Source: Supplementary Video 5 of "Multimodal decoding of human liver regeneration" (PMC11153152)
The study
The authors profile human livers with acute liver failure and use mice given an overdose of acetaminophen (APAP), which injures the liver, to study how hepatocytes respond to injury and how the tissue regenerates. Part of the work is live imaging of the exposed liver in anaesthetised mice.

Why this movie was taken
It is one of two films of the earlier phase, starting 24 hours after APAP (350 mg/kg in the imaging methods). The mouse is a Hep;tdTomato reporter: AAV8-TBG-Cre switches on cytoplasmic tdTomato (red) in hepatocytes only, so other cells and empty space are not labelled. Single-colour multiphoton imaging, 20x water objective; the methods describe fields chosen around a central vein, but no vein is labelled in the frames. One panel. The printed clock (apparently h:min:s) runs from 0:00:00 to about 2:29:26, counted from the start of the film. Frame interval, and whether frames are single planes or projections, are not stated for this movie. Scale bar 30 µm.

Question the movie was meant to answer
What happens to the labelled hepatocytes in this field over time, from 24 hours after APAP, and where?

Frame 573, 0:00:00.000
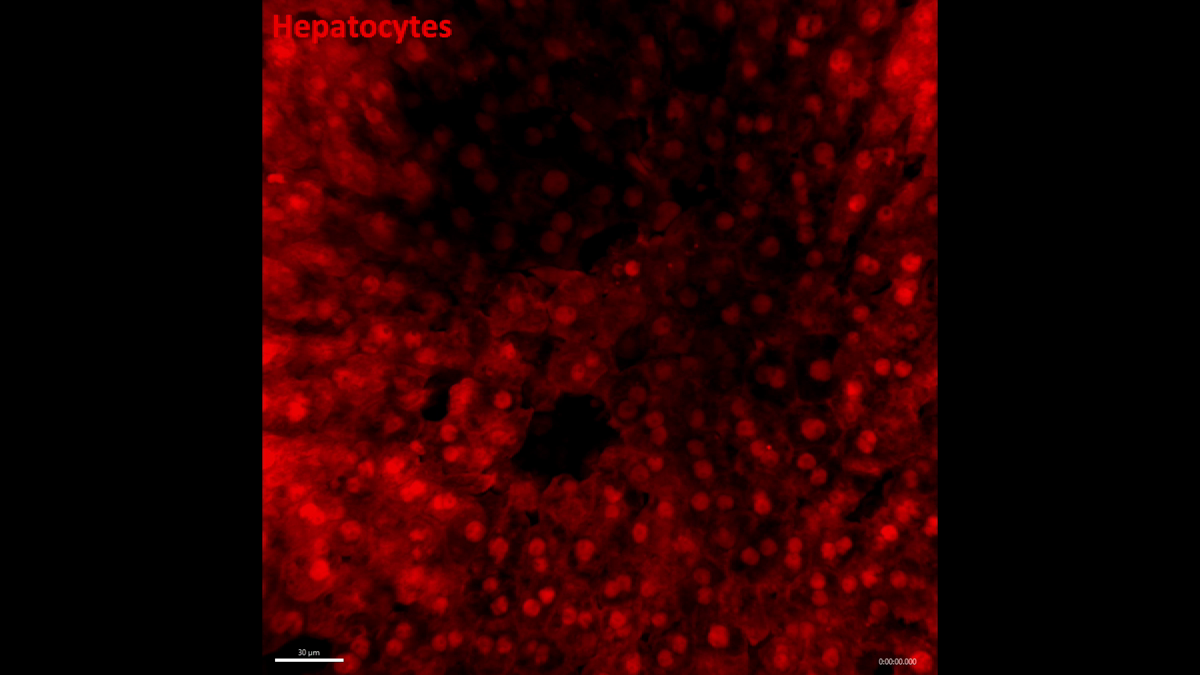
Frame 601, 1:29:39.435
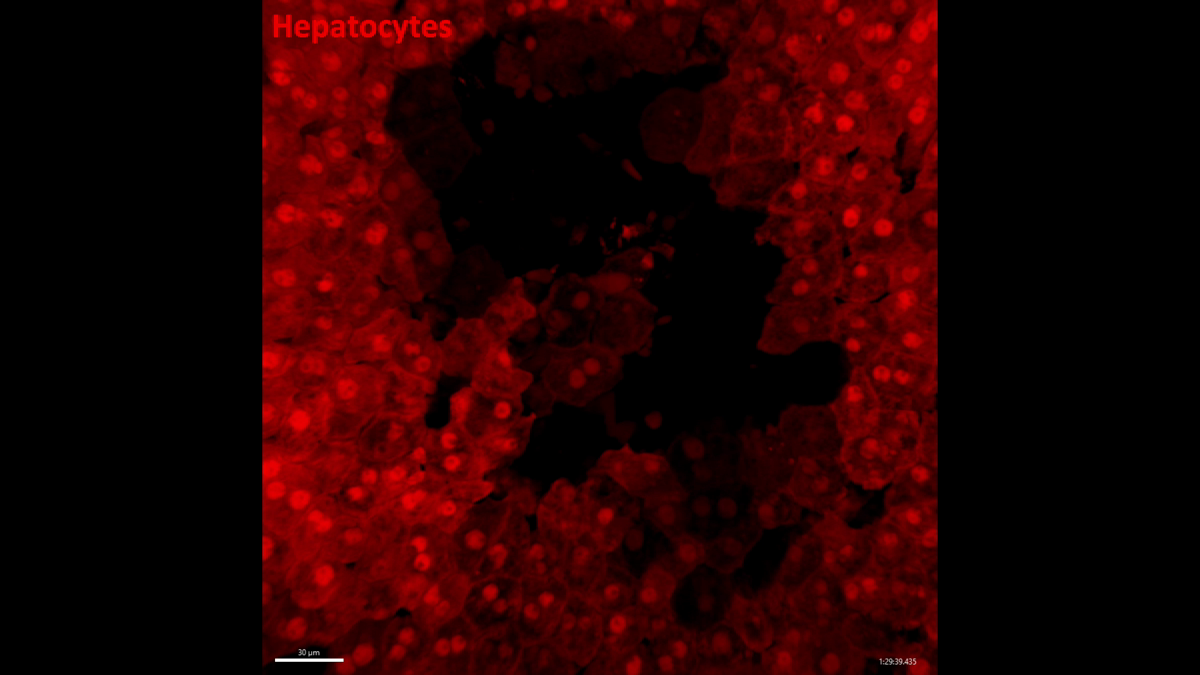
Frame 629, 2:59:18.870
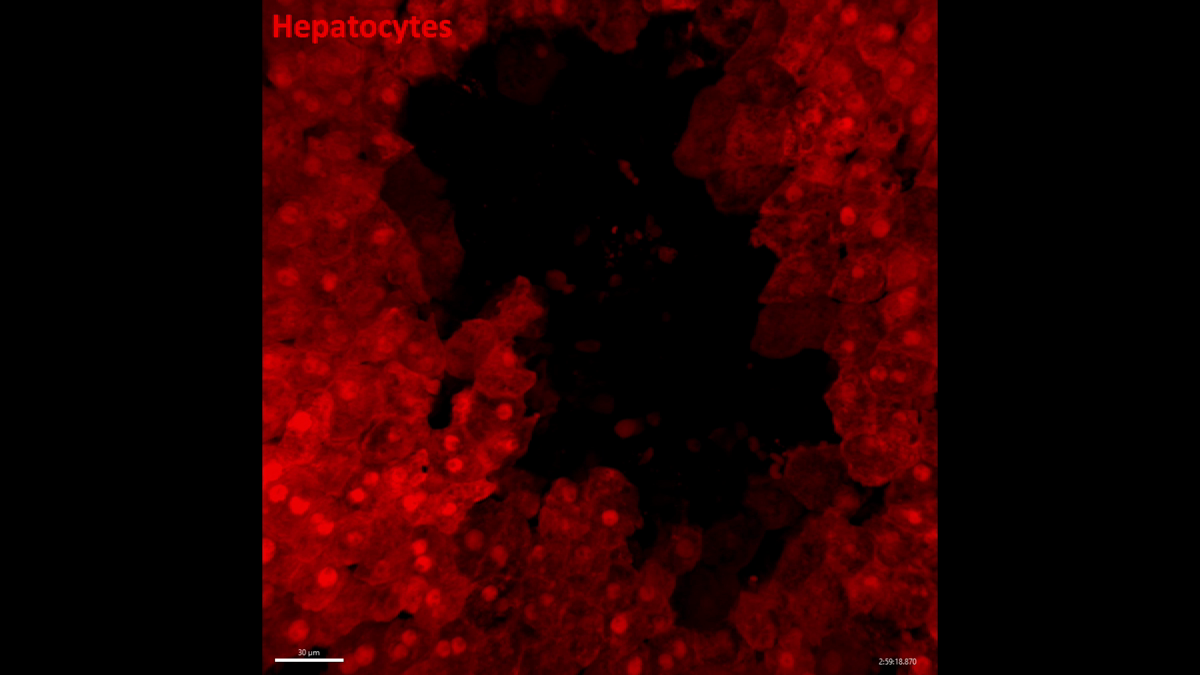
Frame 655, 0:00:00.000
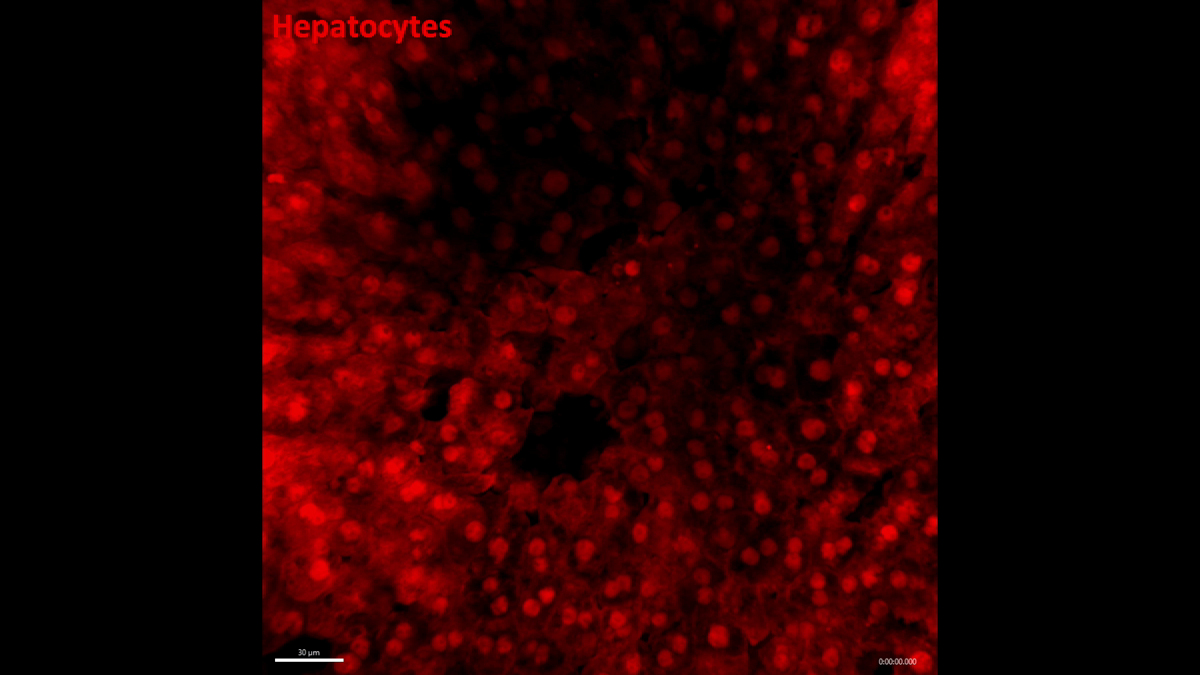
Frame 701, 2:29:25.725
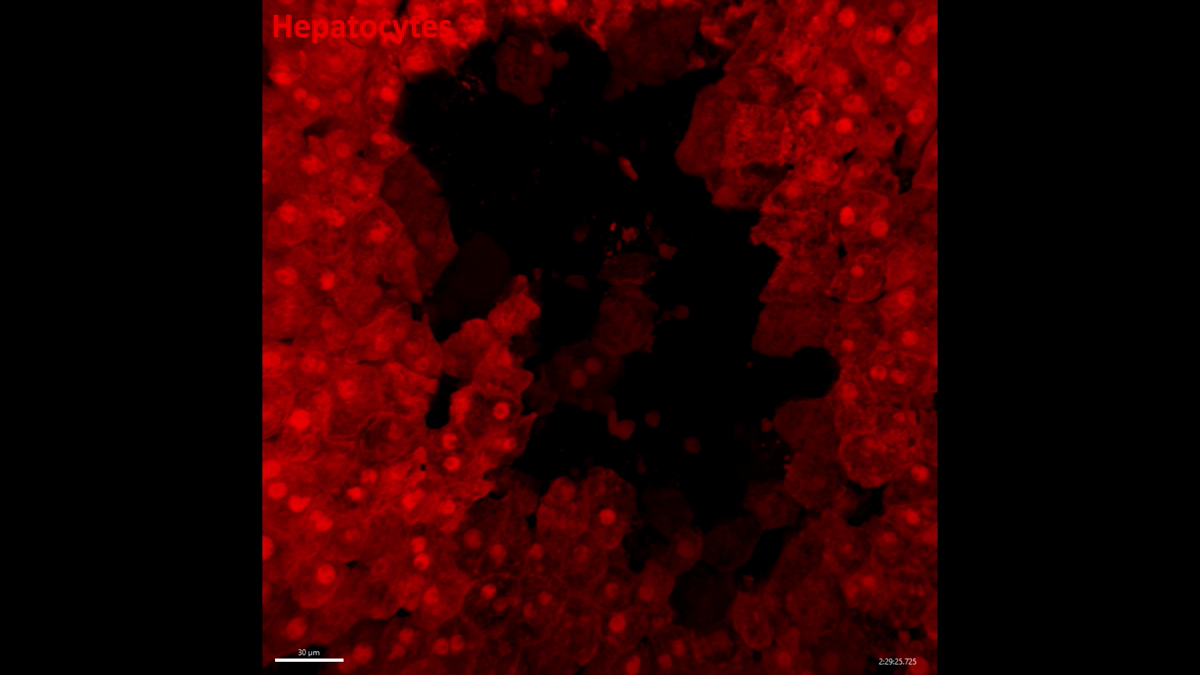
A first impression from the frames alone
Beads, then a crescent brighter than the cell itself, form on the edge of a failing hepatocyte. Seen: a row of small beads lines this free edge at 2:29. By 2:39 to 2:59 there is a curved, beaded crescent brighter than the adjoining cytoplasm, and only specks remain by about 3:39. The cell behind it keeps its outline but dims. Inference: simple blebs from a leaking cell should be no brighter than their source. The crescent may therefore be concentrated shed membrane and cytoplasm, a residue of the cell just lost next door, or a phagocyte pressed against the edge. Shedding of damaged membrane would be a repair attempt that might explain why this cell outlasts its neighbours.

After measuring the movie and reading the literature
Dying liver cell buds where its neighbour burst
In one fading liver cell of an acetaminophen-injured mouse, small buds and a bright rim appeared on the side where a neighbour had just burst, but how its bright crescent formed was not filmed, because the imaged plane shifted at that moment.

The limits come first. This is one crescent on one cell. It first appears across a plane or position step that Video 4 shares at the same clock time, so its formation from beads was not filmed. No label identifies membrane, organelles or phagocytes.

What is seen is still a coherent event. The file is a 27-point film on a loop, sampled every 10 min. At the lower right of the wound a dim hepatocyte, A, vanishes between 2:19 and 2:29. In the first frame without A, two new beads sit on the bared face of its neighbour B. By 2:39 a crescent is there, mean 89 and peak 115, against 50 in B. It is contiguous with B for two frames, then breaks up and shrinks over an hour. B fades but keeps its outline; part of that fading is regional. Two of the late specks are older than the event and can be followed from 0:49.

The first reader thought that a bleb cannot outshine its source. It can, if it holds cytosol without organelles, but the evidence for that here is mixed. The crescent's mean matches nuclei, another organelle-poor compartment, while its peak exceeds them. Two clear blebs in Video 4 were only about 0.9-1.5 times their cell body.

The location is the more interesting part. Of four bared faces measured, on four hand-picked occasions in two films, three brightened clearly and one weakly; one dimming control face did not. Yet two of the three positive faces had begun to brighten before the neighbour was fully gone. Baring may amplify the change without starting it, or both cells may simply share an injury.

I favour oncotic blebbing of B, at about 55% for the crescent and 75% for the beads and rim. A structure brought into view by the step, or a labelled phagocyte, remain open: Video 4 has mobile red bodies and a crescent that grows rather than shrinks. A's residue is too dim unless concentrated. Protective repair has no support, since B goes on fading.

The paper cites the films only for real-time necrosis; Fig. 3 and Extended Data Fig. 8 show the later migration phase. Blebbing before rupture in energy-depleted cells is established (PMC3513597). What may be left as new is its placement on a bared face, and that needs a blind count in the raw z-stacks.

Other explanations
Pre-existing structure brought into view by the 2:39 step: about 17% for the crescent. For: exact timing, in both films. Against: beads are on the bared face one frame earlier; p2 and p3 stay visible across the step.
Labelled phagocyte or process of another cell: about 15%. For: Video 4 has tdTomato-positive bodies that move and change shape, and a crescent-like body that grows for an hour to 113, above the host nucleus at 70; this crescent's peak also exceeds nuclei. Against: it shrinks and fragments in place. No leukocyte label.
Residue of lost neighbour A: about 8%. For: debris puncta remain there, and explain some beads and specks. Against: A was too dim unless strongly concentrated.
Active protective shedding or ESCRT repair: under 5%, untestable here.
Compression noise: under 1%; repeats of the loop give identical maxima (115, 115; 98, 98).

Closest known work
PMC3513597, opened at matching passages, is nearest: a review in which ATP-depleted or oxidatively stressed cells swell, membrane detaches from cytoskeleton, blebs form, permeability rises and the cell ruptures. Same: blebs on a failing, leaking cell. Left as new: blebs and rim on the face bared by a neighbour's lysis, in live APAP-injured liver; and this rests on few faces.
PMC11153152 (source, opened): same film, event not described.
PMC11040347 and PMC6115735 (opened at matching passages): APAP liver intravital work; no bleb passage returned.
PMC8167089 (abstract only): ESCRT-III in ferroptosis, the kind of repair invoked; not tested here.
PMC10753850 (abstract only): blebs and extracellular vesicles in cancer.
Older hepatocyte-blebbing work is known to me but was not found in these searches, so is only a lead.

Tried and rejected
Compression/loop noise: rejected. A's cytoplasm as the crescent: disfavoured. All final specks as crescent residue: rejected for two tracked puncta. Rim as a feature of every dimming free edge: contradicted by one control face only. Steady focus: local sharpness suggested it, but frame correlation exposed the 2:39 step. Clear-cytosol blebs always much brighter than the body: not borne out by two Video 4 blebs, about 0.9-1.5x once formed. A null rim measure in B's interior failed with a script error and was not rerun. Tracking of p1 lost the original punctum and drifted to another body after 2:39, so p1 is not used.

